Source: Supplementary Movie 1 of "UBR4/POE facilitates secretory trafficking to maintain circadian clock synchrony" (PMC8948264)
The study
The authors ask what the ubiquitin ligase UBR4 (POE in flies) does in the circadian clock neurons of mice and flies, and use cultured human HEK293T cells to study its role in the cell.

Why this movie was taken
It follows a secreted cargo in individual living cells, wild type (WT, top row) or with UBR4 knocked out by CRISPR/Cas9 (UBR4 KO, bottom row). Columns: NPY-GFP (green, neuropeptide Y fused to GFP, the cargo), Golgi-RFP (magenta, labels the Golgi) and the merge. In this RUSH assay the cargo is held in the ER by a streptavidin hook until biotin is added to free it. Biotin (40 µM) and cycloheximide (100 µg/mL) are added at 0 min. Spinning disk confocal, 63X oil objective; whether frames are projections or single planes is not stated. Printed clock -6 to 150 min, 27 frames, so about 6 min apart. Scale bar 20 µm.

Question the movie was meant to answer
Where is the cargo signal over time relative to the Golgi marker, and does this differ between WT and UBR4 KO cells?

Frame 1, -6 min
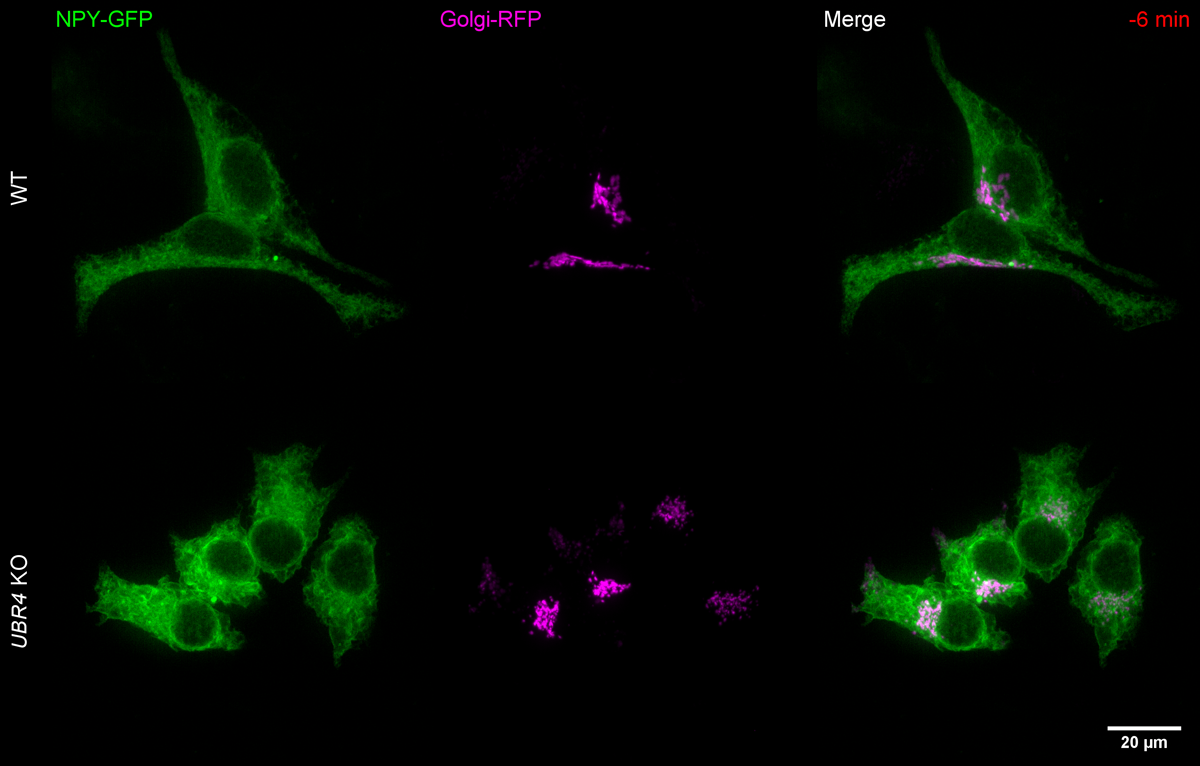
These HEK293T cells hold a secretory cargo at the start of its route. NPY-GFP enters the ER lumen as it is made, and the streptavidin hook keeps it there. Normally, cargo leaves through COPII exit sites, passes through the Golgi, and travels in post-Golgi carriers to the plasma membrane, where fusion releases it. Biotin will displace the cargo from the hook and cycloheximide will stop new synthesis, so one cohort can be followed as a near-synchronous wave. The test is whether cells without UBR4, a very large ubiquitin ligase, move that cohort into or out of the Golgi differently.

Six minutes before biotin, the hook is working in both genotypes: NPY-GFP fills a lacy network out to the cell edges and rims the dark nuclei, as expected because the nuclear envelope is continuous with the ER. The cargo is not concentrated at the Golgi, so the pale merge there probably reflects ER lying over or among Golgi membranes. A few bright cargo dots may be aggregates or slight leak.

Golgi-RFP marks juxtanuclear Golgi, ribbon-like in the two WT cells and more granular in several knockout cells. With so few cells, and the WT pair more stretched, that difference cannot yet be assigned to UBR4.

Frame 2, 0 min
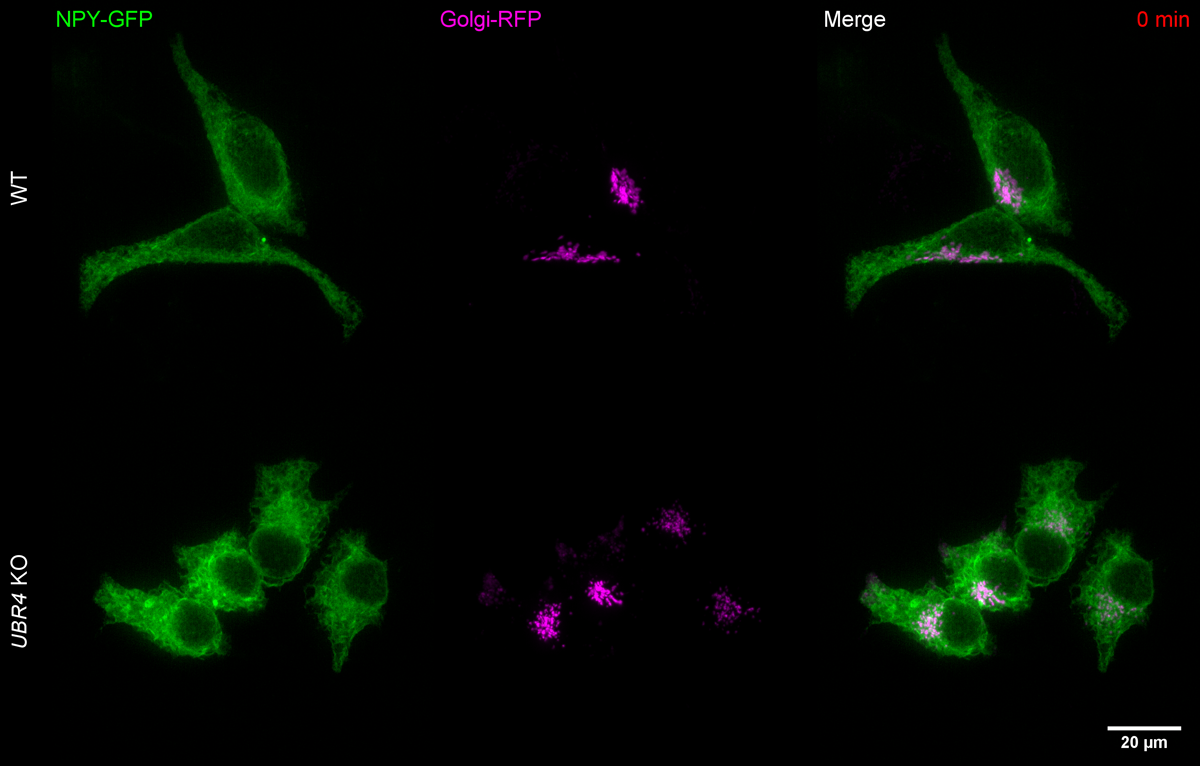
The cargo is still held in the ER in both genotypes as biotin and cycloheximide go in, so this frame is effectively the baseline for the wave. NPY-GFP still fills the network and remains around the nuclei, with no build-up over Golgi-RFP. That is expected, since freed cargo must still be packaged at ER exit sites and carried to the Golgi.

The cells themselves have moved. The upper WT cell has pulled in its long lower process and its Golgi is more compact, while the lower cell's trailing arm has narrowed and its Golgi has become patchier. The softer WT ER texture could be a small focus shift. Knockout cells have changed little. WT Golgi shape can therefore change within 6 minutes without cargo arriving, which is another reason not to credit UBR4 with the starting difference.

One bright cargo dot now lies beside the lower WT nucleus instead of along its Golgi; if it is the same dot, it is probably a mobile carrier or aggregate.

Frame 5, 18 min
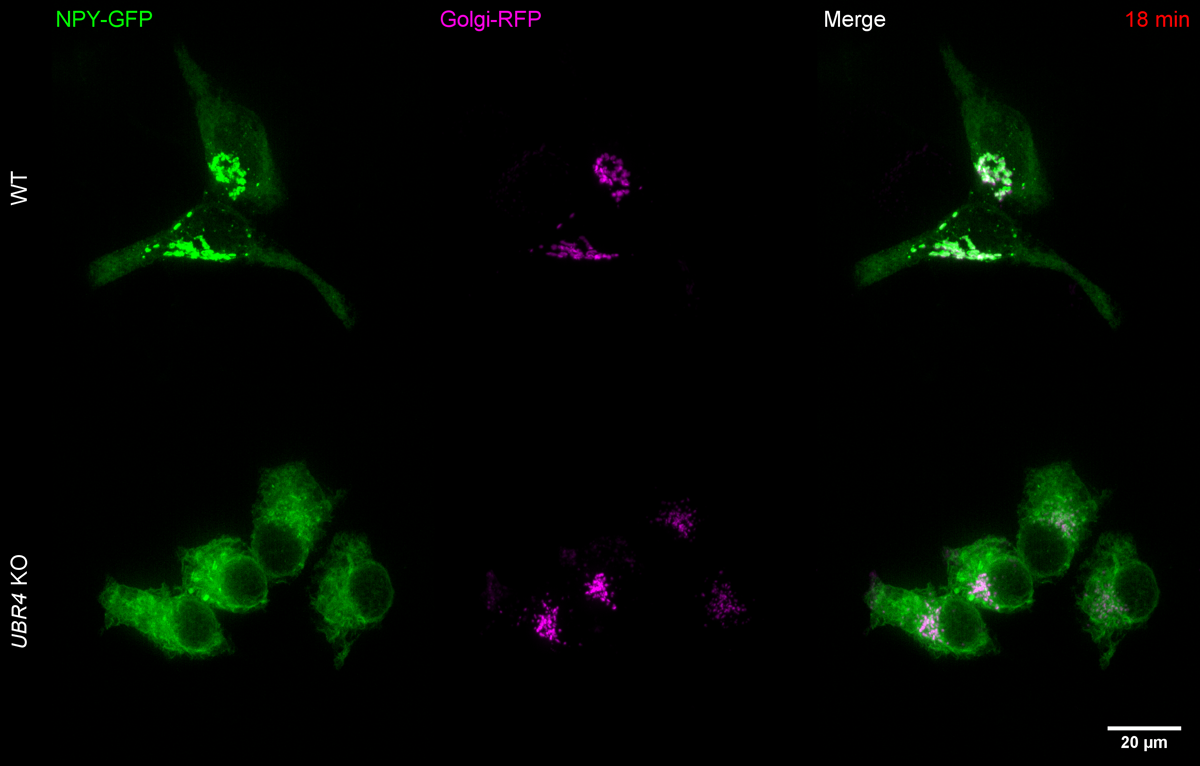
The two genotypes have separated: WT cells have moved much of their cargo from ER to Golgi, while knockout cells still hold most of theirs in the ER. In WT, NPY-GFP was still reticular at 6 min, concentrated on Golgi-RFP by 12 min and brightened there by 18 min as the ER and nuclear rim dimmed. With synthesis blocked, this is relocation of existing cargo, presumably by COPII-dependent export. Spots beside the lower WT nucleus partly match small Golgi-RFP pieces, so some are probably outlying Golgi elements, others perhaps transport intermediates.

Knockout cells keep their nuclear rims and diffuse ER signal, and cargo over Golgi-RFP is no brighter than before biotin. The third cell from the left shows a few fine dots, possibly ER exit sites, but there is no general rise in dots, and the bright bodies in the second cell were already there at 6 min. The delay lies before Golgi accumulation; late hook release, slow packaging or failed carrier delivery could each explain it. In HeLa cells, high cargo and hook expression delays ER export after biotin (PMC12708715), and the two left-hand knockout cells start with about 1.7 times the WT cargo signal. The right-hand knockout cell matches WT yet is also late, so cargo load alone is a poor explanation, though hook level is unknown.

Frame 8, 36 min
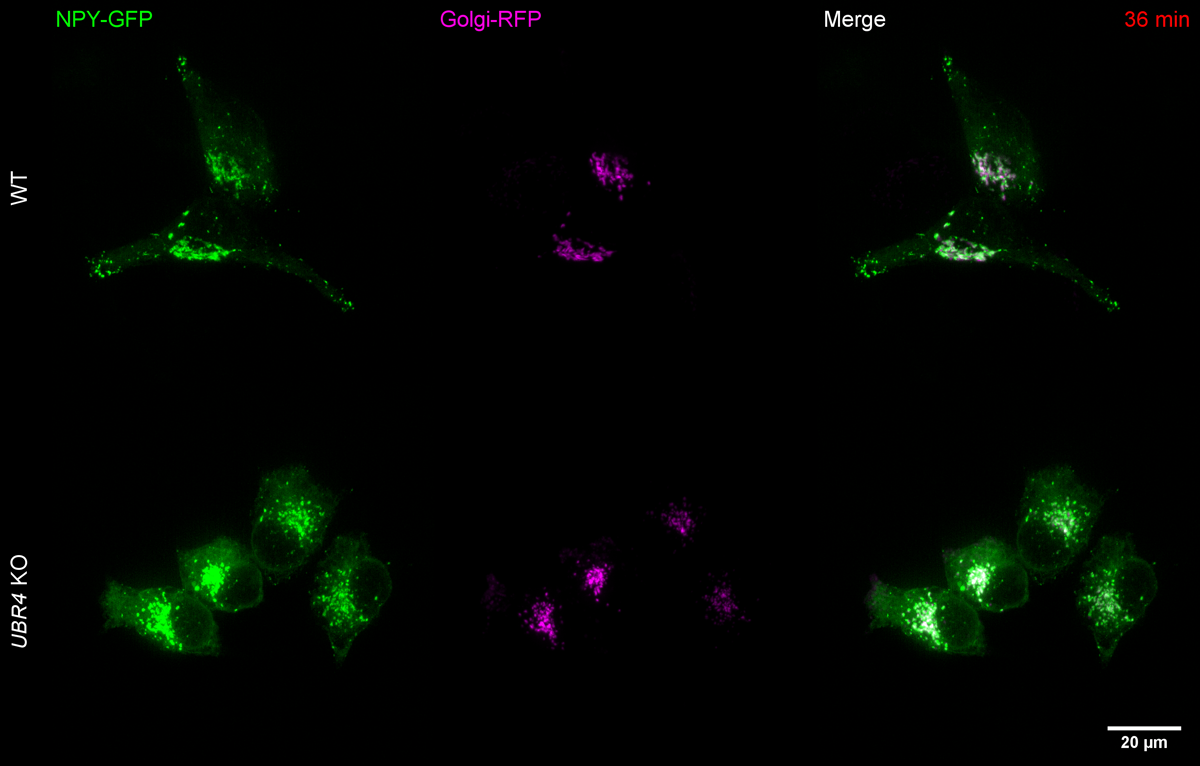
Both genotypes have moved on one stage: WT cells are now emptying their Golgi, while knockout cells have filled theirs. In WT, NPY-GFP dots without Golgi-RFP spread into the cytoplasm from 24 min and gather at the process tips by 30 to 36 min, as Golgi and diffuse cargo dim. These are probably post-Golgi carriers, driven outward along microtubules by kinesins and arriving faster than they fuse. The dimming would fit secretion, but no fusion is resolved, and acidic carriers or bleaching could also lower GFP signal.

In all four knockout cells, cargo leaves its reticular pattern between 18 and 24 min, forming many dots and already brightening over Golgi-RFP. Golgi cargo peaks by 30 to 36 min, most densely in the two left-hand cells, as the ER and nuclear rims fade. Golgi filling therefore starts about 12 min later than in WT, but once started it peaks within about 6 to 12 min, as in WT. That looks more like a late start than a uniformly slow transfer. A shared lag in these four cells could reflect UBR4 loss, higher hook levels or later effective biotin arrival, which the movie cannot separate. Dots beyond the Golgi are probably ER exit sites or intermediates, though some later ones could be post-Golgi carriers.

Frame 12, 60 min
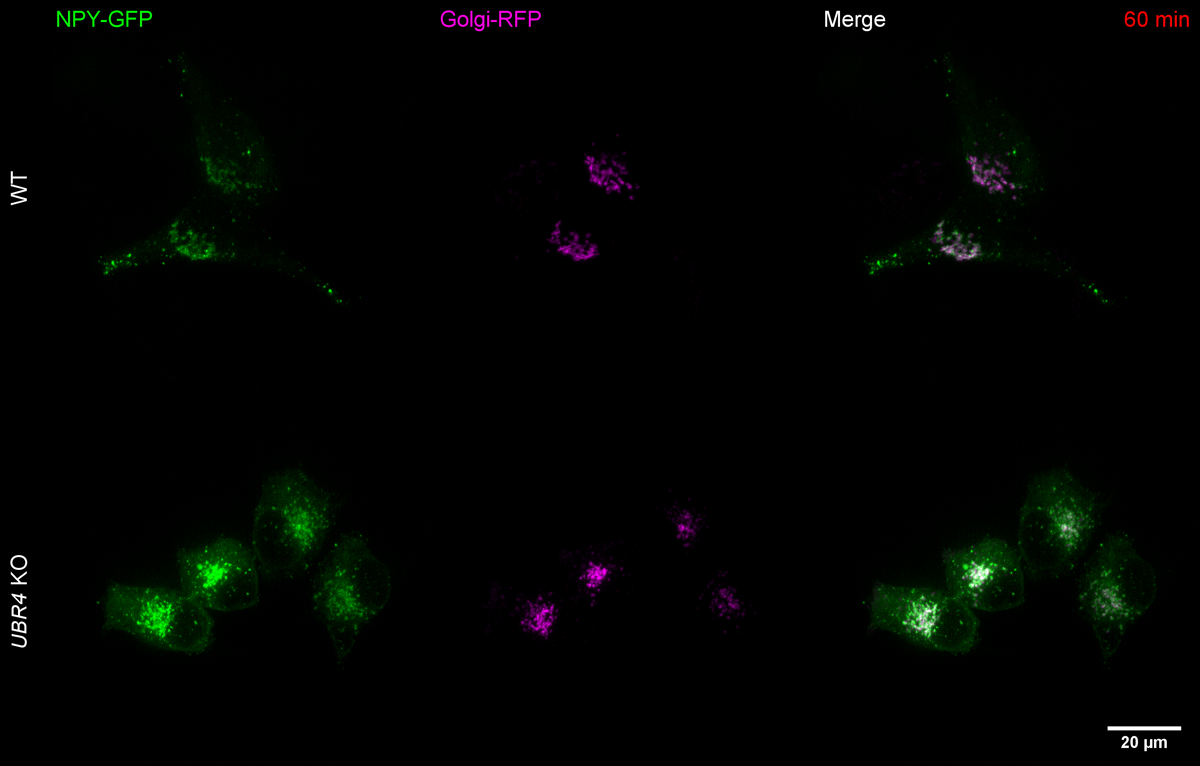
WT cells are in a late phase of the wave, while knockout cells still hold much of their cargo at the Golgi. WT Golgi NPY-GFP has fallen to roughly a quarter of its 18 min level while Golgi-RFP membranes remain, so cargo is draining from a persisting organelle. Carrier clusters at the process tips also thin instead of growing, so the lost cargo is not simply piling up there; release by fusion is the likeliest fate. Golgi-RFP has faded by the same third or so in both genotypes since 0 min, which suggests similar bleaching, yet total NPY-GFP is down to about 23% in WT and 47% in knockout cells. Bleaching alone is therefore a poor explanation for the difference.

In knockout cells, the scattered dots become fewer and dimmer, leaving a juxtanuclear cargo pool over Golgi-RFP, brightest in the two left-hand cells. Small dots also appear along the knockout cell margins from about 42 min; these are probably post-Golgi carriers and, with the falling total, suggest that secretion has begun. Retention well after 36 min could mean slower Golgi exit too, but continued late ER input or a larger cargo load could equally sustain it. Load is a weaker explanation in the right-hand cell, which began as bright as WT but still keeps over half of its peak Golgi signal.

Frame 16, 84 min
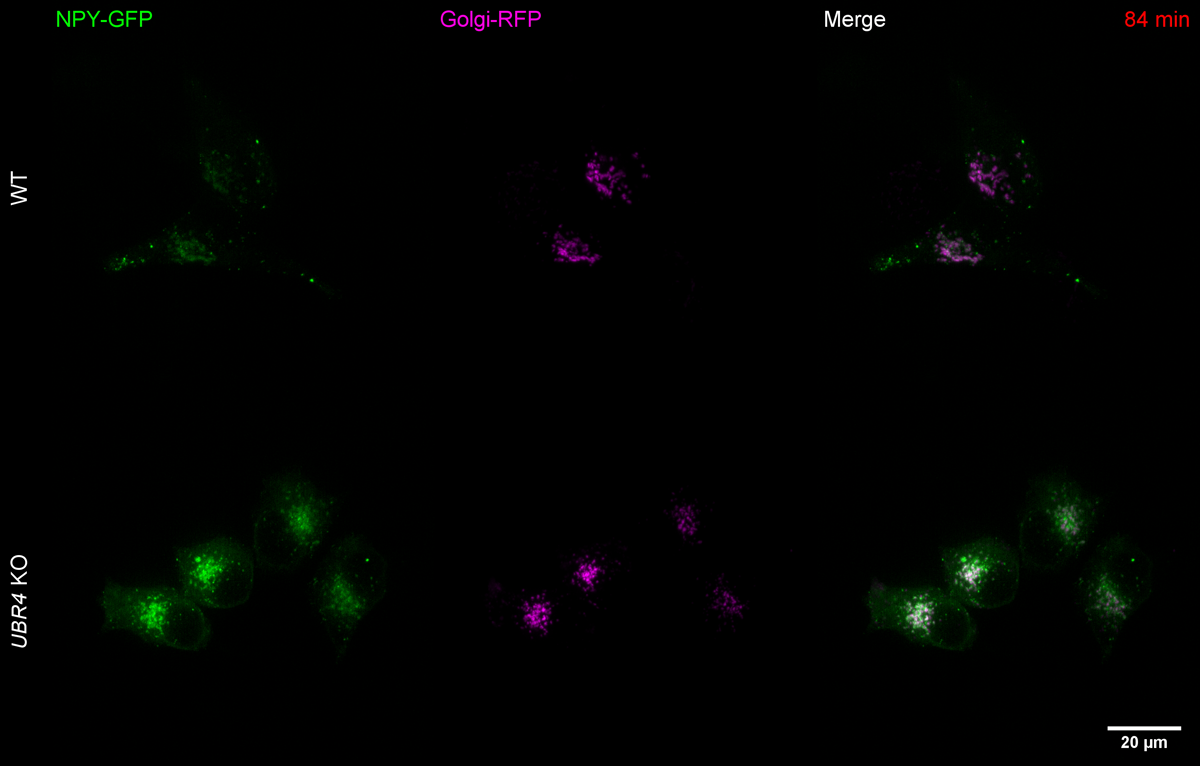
WT cells have little cargo left to move, while knockout cells are still draining their Golgi slowly. In WT, NPY-GFP is only a faint trace on persistent Golgi-RFP membranes. The carrier cluster near the end of the lower cell's trailing arm dwindles to one bright dot and a few dim ones, while a thinning group remains at the opposite end of that cell. Carriers are not visibly accumulating anywhere, which still fits secretion as the main fate.

Knockout Golgi cargo dims gradually with no sharp emptying step. Forty-eight minutes after the 36 min frame, where it was already concentrated, it remains obvious, whereas WT went from a filled Golgi at 18 min to mostly drained by 60 min. A simple late start therefore seems insufficient. Slower exit is possible, but the lingering diffuse signal and faint nuclear rims suggest residual ER cargo that may still be feeding the Golgi, and cargo load is not matched in most cells.

A bright dot beside the right-hand knockout nucleus persists from 72 min and could be a stalled carrier, an aggregate or cargo in an endolysosome.

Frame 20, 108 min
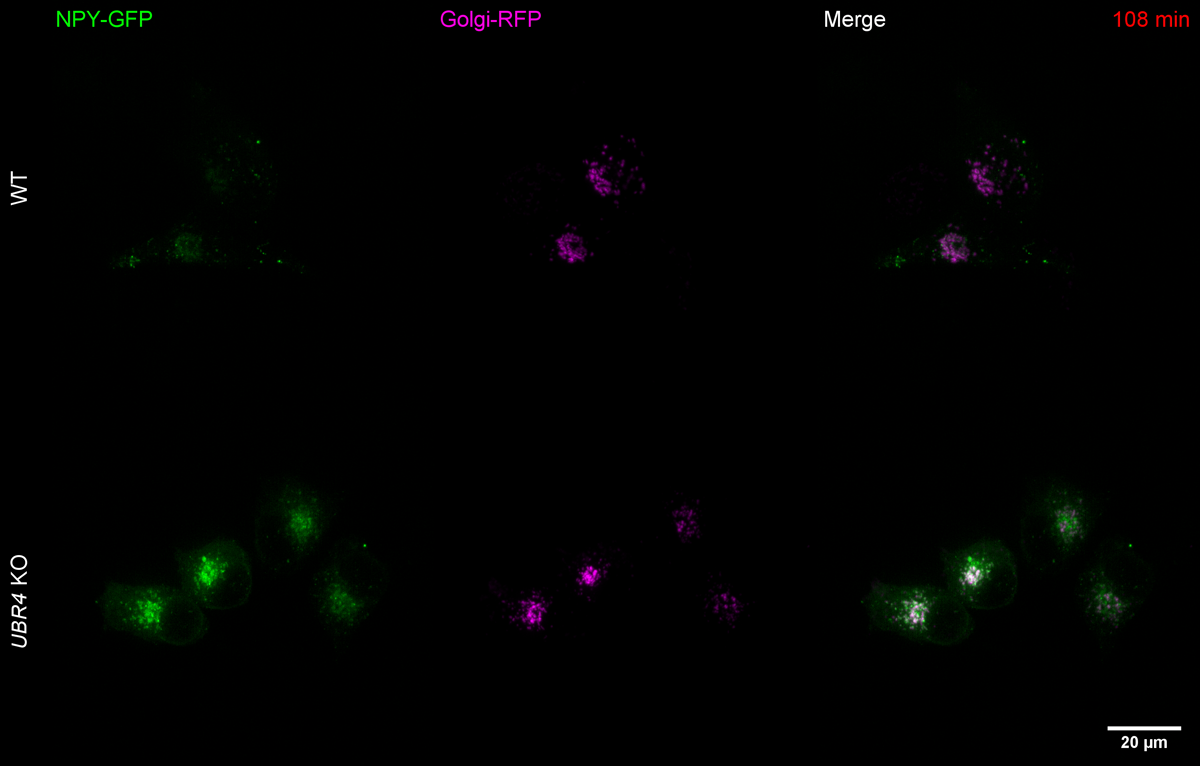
Knockout cells still lose Golgi cargo slowly, whereas WT cells have almost finished. Knockout NPY-GFP remains concentrated over Golgi-RFP, most strongly in the two left-hand cells, as surrounding dots thin. Total knockout cargo falls by about a fifth over these 24 minutes while Golgi-RFP falls by about an eighth, so bleaching may account for a growing share of the dimming. Faint nuclear rims persist, so late ER input could still sustain this pool. The absence of a peripheral carrier build-up argues against a block confined to final fusion, but does not separate slow Golgi exit from prolonged filling.

In WT, Golgi cargo is nearly gone from the upper cell and still weakly visible in the lower one. The lower cell's trailing arm retracts by about 10 µm, and its brightest cargo dot moves inward with the tip, so retraction is probably carrying a stalled compartment. Its Golgi rounds up while the upper cell's spreads around the nucleus, so Golgi shape changes largely independently of cargo load.

Some knockout cargo sits in long-lived bodies. In the second cell from the left, a rounded bright body with little Golgi-RFP is clear beside the Golgi by 90 min and persists. In the right-hand cell, the bright dot moves about 3.5 µm from beside the nucleus to the cell margin between 84 and 96 min, then stays there without dispersing. Endolysosomes, aggregates or stalled carriers are all possible.

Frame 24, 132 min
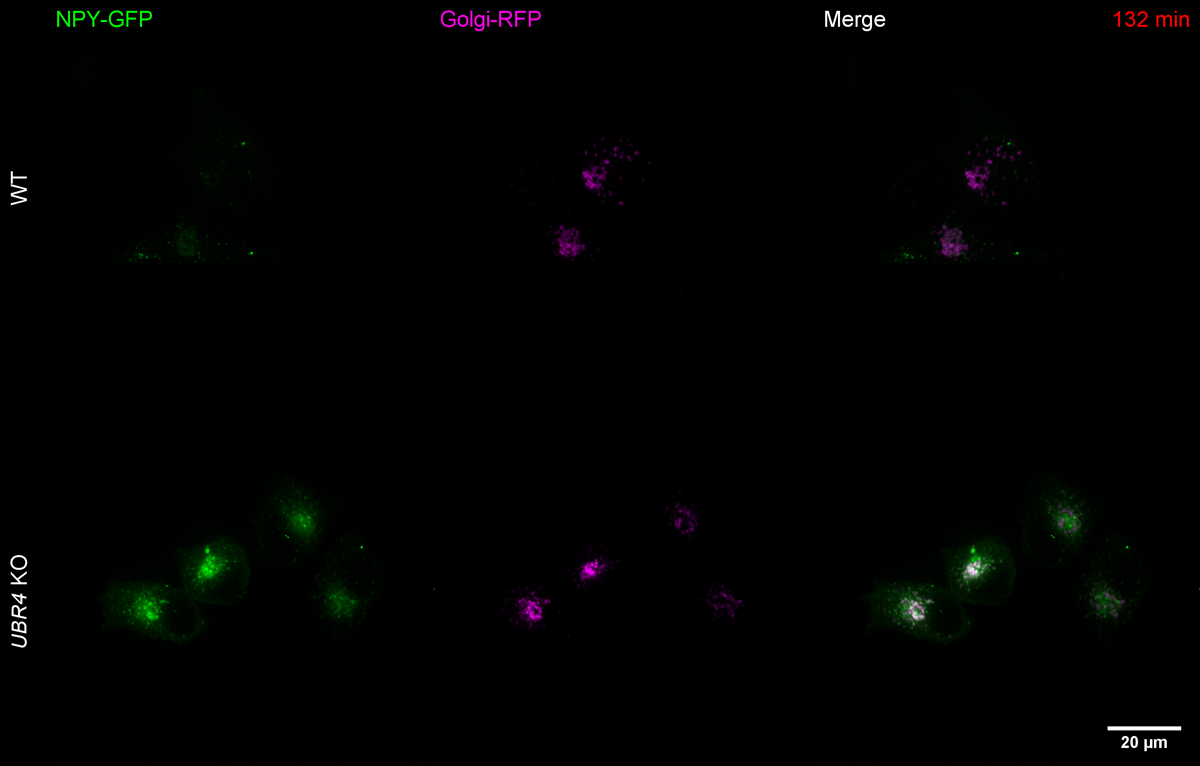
Knockout cells keep a cargo pool in the Golgi that now barely shrinks, while WT cells have almost none of the cargo cohort left. In the two left-hand knockout cells, NPY-GFP over Golgi-RFP is close to a plateau over these 24 minutes; in the two right-hand cells it falls by about 15%. Golgi-RFP fades by a similar amount, about 12% overall, so bleaching could account for much of the remaining cargo loss and net Golgi export may be very slow. Faint nuclear rims remain, so slow exit and residual ER input are unseparated.

In the second knockout cell from the left, the bright body beside the Golgi still lacks obvious Golgi-RFP and keeps its brightness. It could be a large post-Golgi carrier, an aggregate or an endolysosome, though strong acidity would dim GFP. The bright dot at the right-hand cell's margin also stays in place, so some knockout cargo sits in long-lived compartments.

In the lower WT cell, the brightest dot in the trailing arm moves steadily about 8 µm toward the cell body. That net speed, roughly 0.3 µm/min, is far below typical motor-driven transport, and the arm's tip draws in at the same pace with the dot a constant distance behind it. Arm retraction is therefore probably carrying a stalled compartment inward.

